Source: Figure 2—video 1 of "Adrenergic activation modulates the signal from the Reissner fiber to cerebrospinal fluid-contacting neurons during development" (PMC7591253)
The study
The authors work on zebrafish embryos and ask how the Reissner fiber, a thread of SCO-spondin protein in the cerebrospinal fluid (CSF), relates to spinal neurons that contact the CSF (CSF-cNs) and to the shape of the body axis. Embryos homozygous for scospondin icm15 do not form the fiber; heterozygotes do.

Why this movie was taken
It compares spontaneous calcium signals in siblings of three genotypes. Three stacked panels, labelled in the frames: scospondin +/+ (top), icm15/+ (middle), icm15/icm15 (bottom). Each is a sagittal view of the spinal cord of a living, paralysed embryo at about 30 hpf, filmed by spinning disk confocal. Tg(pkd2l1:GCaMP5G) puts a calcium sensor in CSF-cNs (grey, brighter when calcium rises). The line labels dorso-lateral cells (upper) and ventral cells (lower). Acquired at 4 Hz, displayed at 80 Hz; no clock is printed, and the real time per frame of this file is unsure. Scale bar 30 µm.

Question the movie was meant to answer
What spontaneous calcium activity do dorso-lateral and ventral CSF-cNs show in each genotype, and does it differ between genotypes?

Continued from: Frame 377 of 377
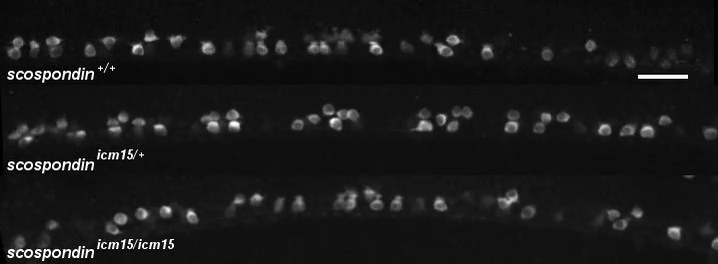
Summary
CSF-cNs line the central canal, and GCaMP5G reports calcium entering them, probably through Pkd2l1 and the voltage-gated channels it recruits; in other embryos, loss of Pkd2l1 nearly abolishes this activity (PMC6143598). In the +/+ and icm15/+ embryos, individual ventral neurons fire intermittently throughout the movie. Calcium typically climbs within one to a few frames and clears within several more, while nearby cells often stay steady, so most triggers appear local to each cell. Some neurons instead hold calcium high, as in a +/+ cell over frames 157–173. Dorso-lateral cells are much quieter but not silent: upper-row neurons fire in icm15/+ (frames 45–52 and 203–207) and in +/+ (near 199 and from 283 to 304). The icm15/icm15 neurons keep a comparable resting signal and fire rarely and mostly weakly, but in at least five cells: near frames 15, 41, 77, 92, 168–182, 238, 269 and 324, among others. The Reissner fiber is not labelled, so its contact with active cells is inferred. Real time per frame is unsure, so durations are given in frames.

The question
Largely answered for these three embryos. Counting rises of at least 20% within three frames, ventral CSF-cNs give roughly 120 events in 12 of 18 cells in +/+ and 100 in 11 of 16 in icm15/+, against 14 in 5 of 22 cells (ventral and dorso-lateral together) in icm15/icm15. At 30% the counts are 63, 49 and 7. Clearly dorso-lateral cells give about 7 events in each sibling. No reliable difference between +/+ and icm15/+ emerges. In the companion movie of the same paper, a vehicle-injected mutant is similarly quiet (2 events, against 68 in its control). The contrast fits the fiber promoting ventral activity, as does the loss of activity after fiber ablation in larvae (PMC10617989). CSF circulation was reported normal in scospondin mutants (PMC6089837), which makes reduced flow a less likely cause. However, one embryo per genotype here, display saturation, uncertain cell identity on the curved mutant axis and no labelled fiber leave the size and mechanism of the difference open.

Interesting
1. Some neighbouring ventral neurons overlap in time: a +/+ pair about 11 µm apart (frames 117 and 236) and an icm15/+ pair about 10 µm apart (near 256). Against time-shifted traces their correlations are weak (0.23 and 0.38), whereas another icm15/+ pair, about 12 µm apart and high together at 139 and 157, is uncorrelated overall, and so are the cells about 125 µm apart that coincide at 92 and 243. Confidence in shared local input is low, because only a few pairs were compared. Recording many pairs with the fiber labelled would test it.

2. Calcium plateaus end abruptly (+/+ frames 157–177; icm15/+ 100–120), and unsaturated cells rise in steps, suggesting prolonged or repeated channel opening. The plateaus are clear, but their cause is uncertain because saturation may hide separate peaks. Patch-clamp recording with faster, unsaturated imaging could distinguish these causes.

3. Several icm15/icm15 neurons still fire, with onsets as abrupt as one frame (324). In the companion movie, epinephrine-injected mutants show many transients, so the neurons remain able to respond and lack mainly their usual drive. The residual events are convincing, but their source is a guess; it could be intrinsic Pkd2l1 opening. Imaging scospondin; pkd2l1 double mutants, and counting events across many embryos, would show whether they need the channel.

